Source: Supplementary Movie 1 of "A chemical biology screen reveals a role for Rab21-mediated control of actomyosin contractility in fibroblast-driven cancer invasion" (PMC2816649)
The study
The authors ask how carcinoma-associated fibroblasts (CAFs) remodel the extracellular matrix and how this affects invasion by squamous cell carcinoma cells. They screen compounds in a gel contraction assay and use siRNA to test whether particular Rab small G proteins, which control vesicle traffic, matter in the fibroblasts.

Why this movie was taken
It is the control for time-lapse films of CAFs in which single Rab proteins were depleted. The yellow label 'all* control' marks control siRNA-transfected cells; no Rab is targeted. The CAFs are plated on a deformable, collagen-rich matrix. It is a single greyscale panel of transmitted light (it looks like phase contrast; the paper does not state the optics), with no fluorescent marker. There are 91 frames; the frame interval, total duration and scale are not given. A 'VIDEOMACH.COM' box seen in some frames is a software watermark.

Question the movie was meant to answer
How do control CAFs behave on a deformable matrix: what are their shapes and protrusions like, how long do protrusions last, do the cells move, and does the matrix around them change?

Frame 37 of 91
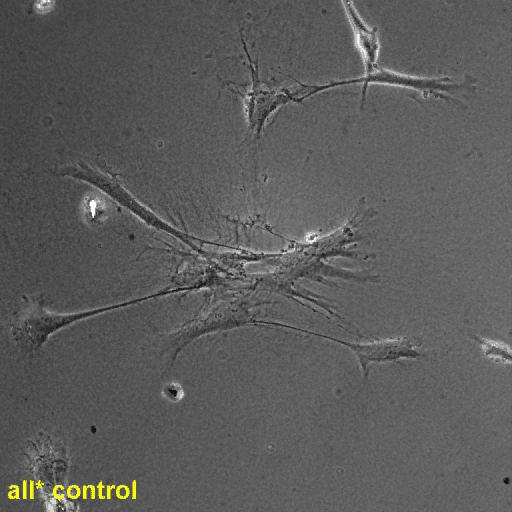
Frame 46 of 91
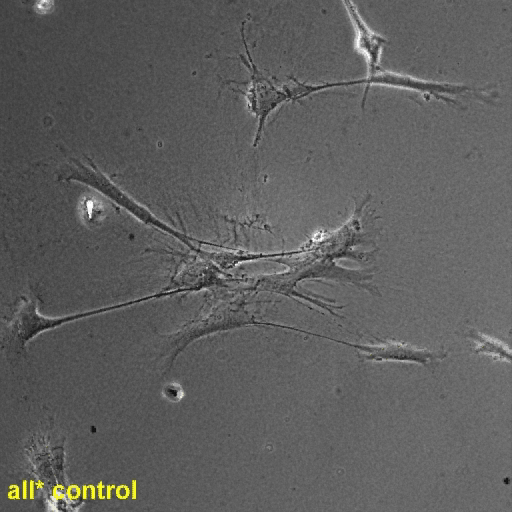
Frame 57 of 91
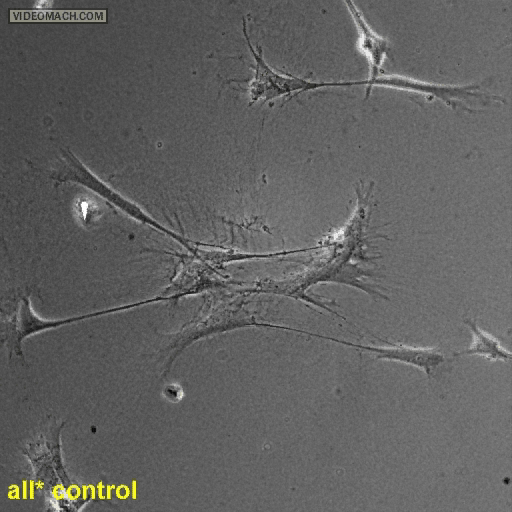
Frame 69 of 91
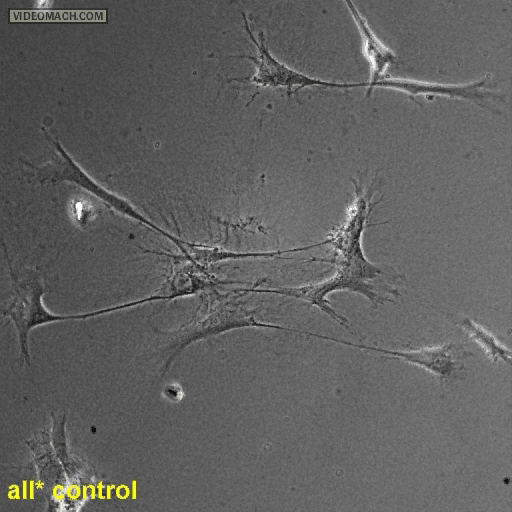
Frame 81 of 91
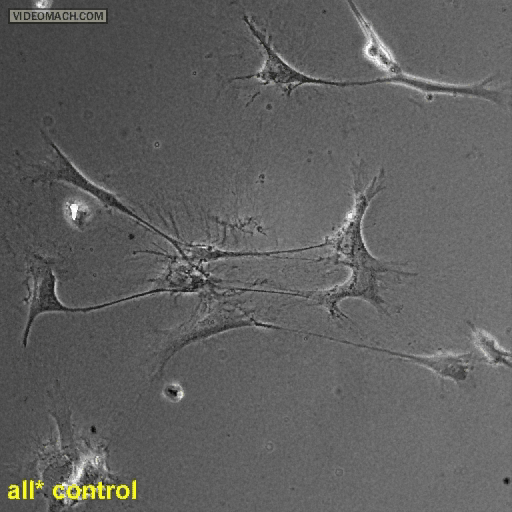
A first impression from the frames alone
Gel recoil gives a label-free reading of when an adhesion fails: sudden at one site, gradual at another. Seen, as tracked in the earlier notes: the strand, speck and knobbed material jump 0.2-0.3% of the field width within one frame as the tail lets go, while gel beyond the right-hand cell relaxes by about 0.4% over several frames as its concave arc forms. The arc begins as a small dent (frame 67) and widens along the edge (69-73). Inference: a tail on few adhesions fails all at once, whereas a broad side unzips adhesion by adhesion. Two release modes in one preparation would separate the role of adhesion geometry from that of contractility.

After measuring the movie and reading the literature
Gel springs back when fibroblasts lose their grip
Soft collagen gel beside tumour-associated fibroblasts shifted back when the cells let go, within one to four frames in four events and over eight to thirteen frames in one, but one of the two broad margins measured was quick, so this movie does not show that contact shape sets the speed.

Limits first. There is no adhesion marker, no contractility inhibitor and no frame interval, so adhesion failure is inferred, and 'two modes set by geometry' could be tested only by comparing events in this one movie.

The gel movement is real. Gel texture can be tracked once stage jitter is removed. Under the triangular cell the gel was drawn 5.8 px toward the cell, then moved back 1.85 px (0.36% of the field), mostly in frames 53 and 54. This is quick, but two frames rather than one. Beside the right-hand cell the gel was drawn in 4.6 px and returned gradually: 1.94 px over frames 63-69, as claimed, and 3.74 px over 60-80.

With one rule for all events, four of five take 1-4 frames (tail twice, left fan, lower prong) and only the right side takes longer, 8-13 frames. The contrast is smaller if one counts frames above half of the peak: 2 at the tail, 3-5 at the right. Near and far patches at the right agree, so distance is not the reason.

Loss of grip is the best explanation. In three of three events examined, cell margin and gel moved in opposite directions; with intact contacts and falling tension they would move together. At the right-hand cell, spikes vanish over 60-66 and a free edge appears at 65-66. But the fast gel motion starts at 64, while at one height the edge does not move until after 67, and slow drift begins near 55. Some fall in pull is therefore likely too. Recovery is 95% beside the arc, 41% above it, -8% below it and 56% at the tail, so it is local and incomplete. Gel on the cell's inner side moves earlier and far past its starting place, which points to pulling by neighbours.

The geometry rule is weak. Thin margins jumped quickly in three of three events, two in the same cell, yet the tail's shortening over 13-20 gave almost no recoil. Broad margins were gradual in one of two: the left fan released in bursts at 26 and 28. That counterexample is imperfect, because the gel moved further than it had been loaded since frame 1 and its lower side is not clean recoil.

The paper mentions local matrix deformation, not recoil. Adhesions uncoupling from collagen, and fibre release, are known (PMC4643399; PMC2764386). What is left is a small measured example, with the slow kind seen once.

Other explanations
1. Falling contractility with adhesions intact. For: slow drift from about 55 and fast gel motion at 64 before edge retraction at y=226. Against: from 66 the edge goes inward while the gel goes outward. About 15% as the main cause on the right; a partial share is likely, especially before 66.
2. Pull by neighbouring cells. For: gel on the inner side moves left from 57 (2 sd), before the right side at 64, and ends 5.75 px past its start, so this is not simple recoil; its correlation with the right side (-0.65 at zero lag) therefore cannot be read as one cell relaxing on both sides. It likely also acts at the left fan. As the main cause on the right about 10%, since that gel returns to near its start.
3. Viscoelastic gel or distance. For: slow motion continues after 70. Against: four events in the same gel are over in 1-4 frames, and near and far right patches both take 8 frames. About 10% for 64-69.
4. Different pre-load or different measuring window. The right total is larger than the tail's and the contrast shrinks to 2 against 3-5 frames above half of peak. Cannot be excluded as part of the contrast, about 30%.
5. Stage, focus or encoding artefact. Far-field corrected, local and directed, two methods agree. Below 2%.
6. Geometry sets the speed: 15-20%.

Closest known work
NEAREST, opened in passages: PMC4643399 (2015). Same: fibroblast adhesions pull away repeatedly, then uncouple from collagen; pliable matrix promotes adhesion retraction; blebbistatin initiates ECM relaxation. Differs: labelled adhesions and fibrils in 3D; no comparison of quick and slow gel recoil at whole margins in the passages read. What is left as new is only the time course of gel return at a few margins in unlabelled 2D-plated CAFs.

PMC2764386 (2007, opened in passages): fibroblasts in collagen, fibres tracked toward and away from cells, fibre release in 'hand-over-hand' cycles. Differs: 10-20 min frames, net displacement, no release kinetics of single margins in the passages read.

PMC4909212 and PMC7854660 (abstracts in a check, not opened): bead-free matrix deformation tracking is established.

From memory, untested: trailing-edge retraction work, corneal fibroblast pseudopod retraction with gel movement, and the load-and-fail clutch model; searches 28, 29, 31, 32, 37 did not return them.

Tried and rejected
Two computations failed for resources and were replaced. Distance as the reason for slowness: not supported. My earlier reading that gel on both sides of the right-hand cell recoils together was dropped: the inner gel overshoots its start by 5.75 px and starts moving earlier. The left fan's lower side was dropped as recoil: no prior loading, motion continues to the end; its width (4.6 frames, largest share 26%) is also no sharper than the right side over 63-69. Patch (395,228) was dropped because edge and spike cross it (cc 0.70). The halo readings at y=214 before frame 69 and all weak halos before 65 are unreliable. Movie 2 as a negative control was rejected as not clean.

